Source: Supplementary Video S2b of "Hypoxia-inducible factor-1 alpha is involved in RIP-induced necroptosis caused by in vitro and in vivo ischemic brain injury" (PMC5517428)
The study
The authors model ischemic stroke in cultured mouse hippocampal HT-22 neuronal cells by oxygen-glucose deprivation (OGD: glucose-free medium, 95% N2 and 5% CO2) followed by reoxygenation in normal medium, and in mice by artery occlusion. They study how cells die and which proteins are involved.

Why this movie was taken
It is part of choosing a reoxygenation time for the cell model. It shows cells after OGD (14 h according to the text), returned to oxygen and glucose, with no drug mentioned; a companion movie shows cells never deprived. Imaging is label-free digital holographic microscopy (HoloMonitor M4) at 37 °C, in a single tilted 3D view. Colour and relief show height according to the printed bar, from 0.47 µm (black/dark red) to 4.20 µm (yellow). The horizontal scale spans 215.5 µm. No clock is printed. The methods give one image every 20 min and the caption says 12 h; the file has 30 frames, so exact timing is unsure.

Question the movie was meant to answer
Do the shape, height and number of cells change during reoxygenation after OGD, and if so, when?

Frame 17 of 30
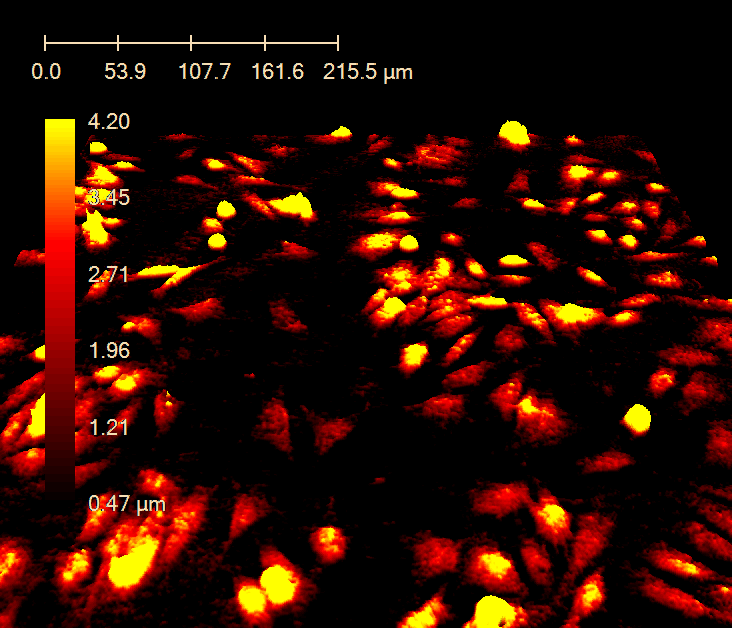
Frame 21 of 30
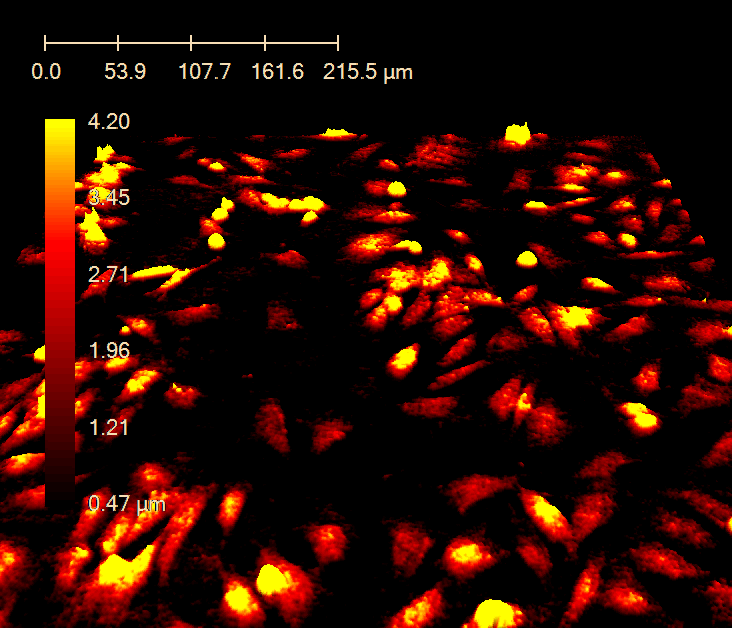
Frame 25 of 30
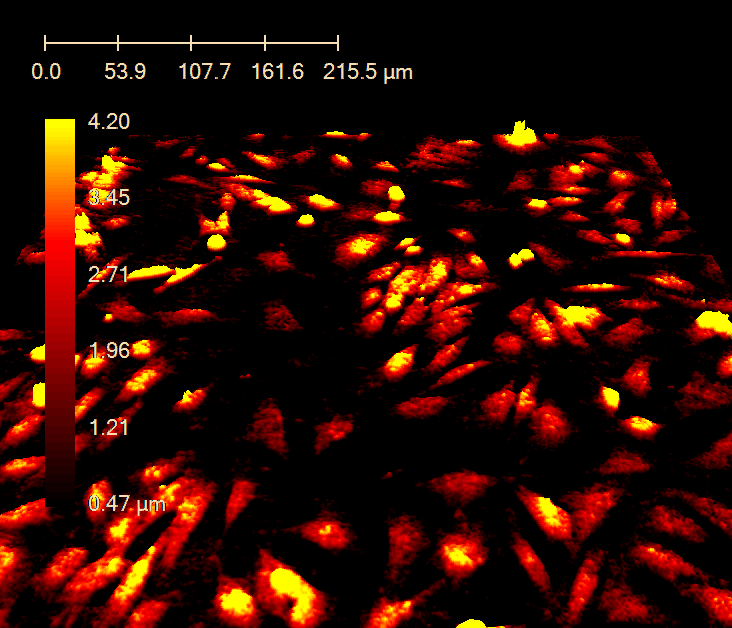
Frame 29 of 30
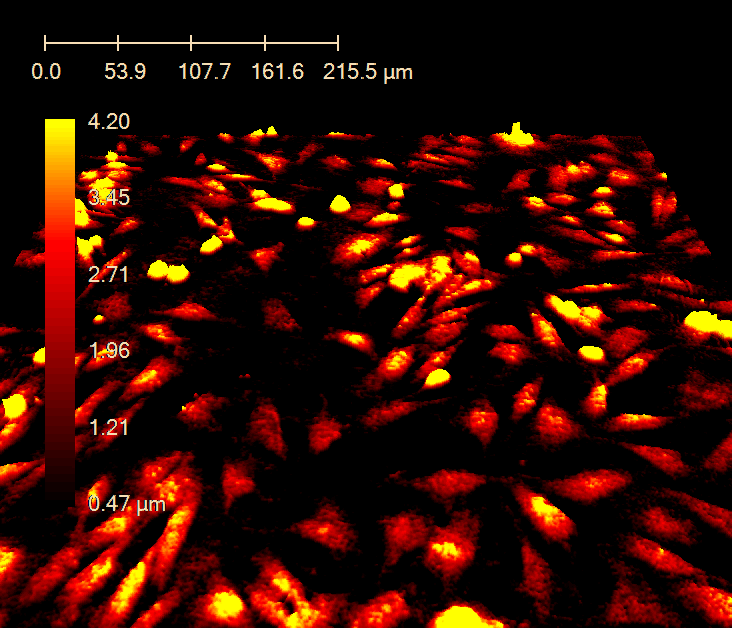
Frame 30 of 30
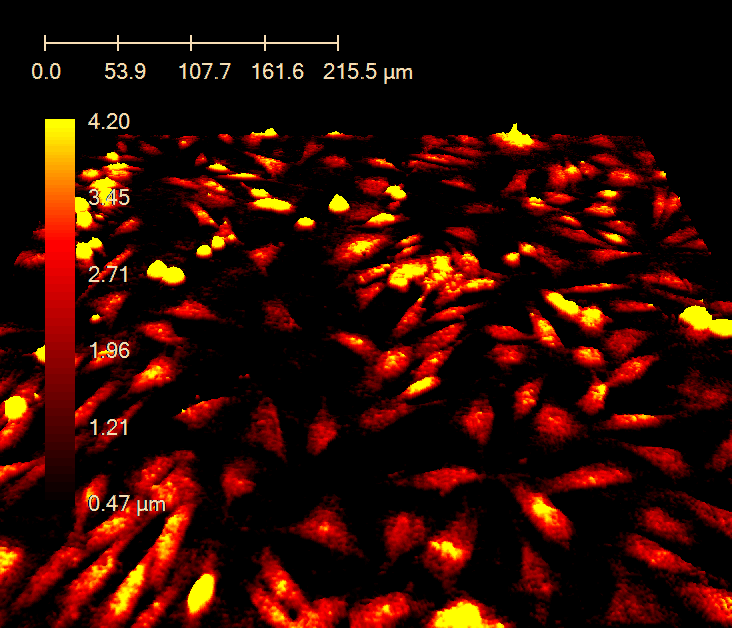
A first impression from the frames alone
Respread cells briefly contract into tall balls and relax again without dividing. Seen: low, spread cells turn tall and compact for about one frame, then return to a lower or elongated single body; one of the frame-29 cells keeps a tall core at frame 30. Known: mitotic rounding normally ends in two daughters, and interphase rounding can follow partial adhesion loss with actomyosin contraction. Inference: after the main recovery some cells pass through an unstable adhesion or contractility state, possibly a calcium- or ROS-driven RhoA pulse. Scoring such cells at a single time point as rounded, and so dying, would be wrong. Cell identity across a 20 min step is likely but not certain.

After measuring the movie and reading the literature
Recovering cells ball up briefly, then flatten again
After oxygen and sugar are given back, a few already-flattened nerve-like cells (four of six events followed) pull up into a tall ball for one to four frames and flatten again as a single body; why they do so, and whether deprivation matters, was not testable.

What could not be tested comes first. There is no nuclear marker, so failed division stays open; undeprived cells move too far per frame for a rate comparison (overlap 0.36 against 0.75); and nothing in the movie reports on calcium, ROS or RhoA.

Cells deprived of oxygen and glucose start this movie as tall clumps and spread over the following hours. The first reader noticed that some cells, once flat, briefly stand up as balls and relax without dividing. That is in the pixels: of six events examined, four return to one lower body, and three of these were followed for three frames or more. One of the six may be a division and one was still tall when the movie ended.

The clearest cell lies alone beside the near-left mass. It is a flat triangle with a tail until frame 17, thickens and turns in 18, is a ball in 19, stretches in 20, and by 24-27 has its former outline near its former place. Its area falls from 717 to 458 pixels and returns to about 750. It stays one body to frame 30. The excursion lasts three to four frames, longer than reported. Two others are domes for a single frame, 23 and 27. A ball in frame 29 is lower in 30, with only that frame of follow-up. The frame-28 ball is followed by two nearby bodies while a neighbour vanishes.

Summed height, tried as a test for division, did not settle it. It matches just before and after in the clearest cell, but drifts from 2800 to 1273 over the same track, and falls by about 30% in the frame-23 cell.

One likely similar cell appears after deprivation with zVAD, and one in the undeprived culture, frames 7-9. The latter counts against a state peculiar to recovery. The best reading, inferred, is ordinary retraction and re-adhesion of non-dividing cells. Partial loss of adhesion triggers ROCK-dependent rounding in HeLa cells (PMC10165398). Reversal of apoptosis is unlikely: no visible blebs, fast, and seen with a caspase inhibitor.

The paper reports that cells re-adhere and resume normal shapes. Figures 1 and 2 show stills and bulk counts, which cannot show the event, and the text read does not mention it. Supplementary Figs S1-S3 were not seen. Death was judged by MTS and PI, so the warning about rounded cells overturns nothing. This is a real, minor event in four cells of one movie. Faster imaging of matched cultures with a nuclear marker would settle division and rate.

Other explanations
Mitotic rounding with an unseen daughter: about 13%. For: brief rounding resembles mitosis; D gives two nearby bodies; dividing-looking doublets occur in S2a. Against: A is one body for 11 frames; local counts do not rise at C or E.
Failed division (slippage or failed cytokinesis): about 10%. For: one body afterwards; nuclei not visible. Against: several cells within hours; rounding over in one to four frames. Not excluded.
Different cells crossing or loose cells landing: about 6%. For: 20-24 min steps. Against: in A-C the low cell disappears as the ball appears and returns as it goes; A is isolated.
Phase-unwrapping or focus error: about 3%. For: saturated display; phase noise in late S3a frames. Against: the footprint shrinks and reorients while neighbours do not change.
Reversal of cell death (anastasis): about 3%. For: cells had OGD. Against: no visible blebbing or fragments, fast, one likely case under zVAD and one in undeprived cells.

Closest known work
Nearest opened: PMC10165398. Interphase HeLa cells round by ROCK-dependent contractility after partial loss of adhesion and can respread on a substrate. Same: non-mitotic rounding, later respreading. Different: enzyme-induced and full detachment, no OGD. Left as new: only a label-free example in 4 cells of one HT-22 movie, with the cause unknown.
PMC6170572 (opened): review of anastasis, recovery of shrunken, blebbing dying cells once the stimulus is removed. Same: reversible shrinkage. Different: death markers and blebbing.
PMC3827932 (opened): HeLa mitosis about 50 min, under 20 min called implausible; timing guide only.
PMC7614879 (abstract only): respreading after mitotic rounding; differs by division.
PMC4651903 (abstract only): rounded contractile amoeboid melanoma cells.
Searches found no report in HT-22 or after OGD.

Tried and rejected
Event rate against control: the automatic detector gave 5 in the main movie and over 200 in undeprived S2a, but S2a cells move too far per frame (overlap 0.36 against 0.75), so these are mostly different cells passing; taken at face value the numbers go against a post-OGD excess. Automatic candidates in S3a and S3c (15 and 13) were mostly flickers or crowding. Overlap tracking of C, D, E and G merged with neighbours or jumped between bodies. Summed height as a division test: inconclusive (A drifts from 2800 to 1273, B falls by about 30%). D was first read as a division, then downgraded to ambiguous after counting neighbours. Frame interval unresolved: 20 min by Methods, 24 min if 30 frames span 12 h.

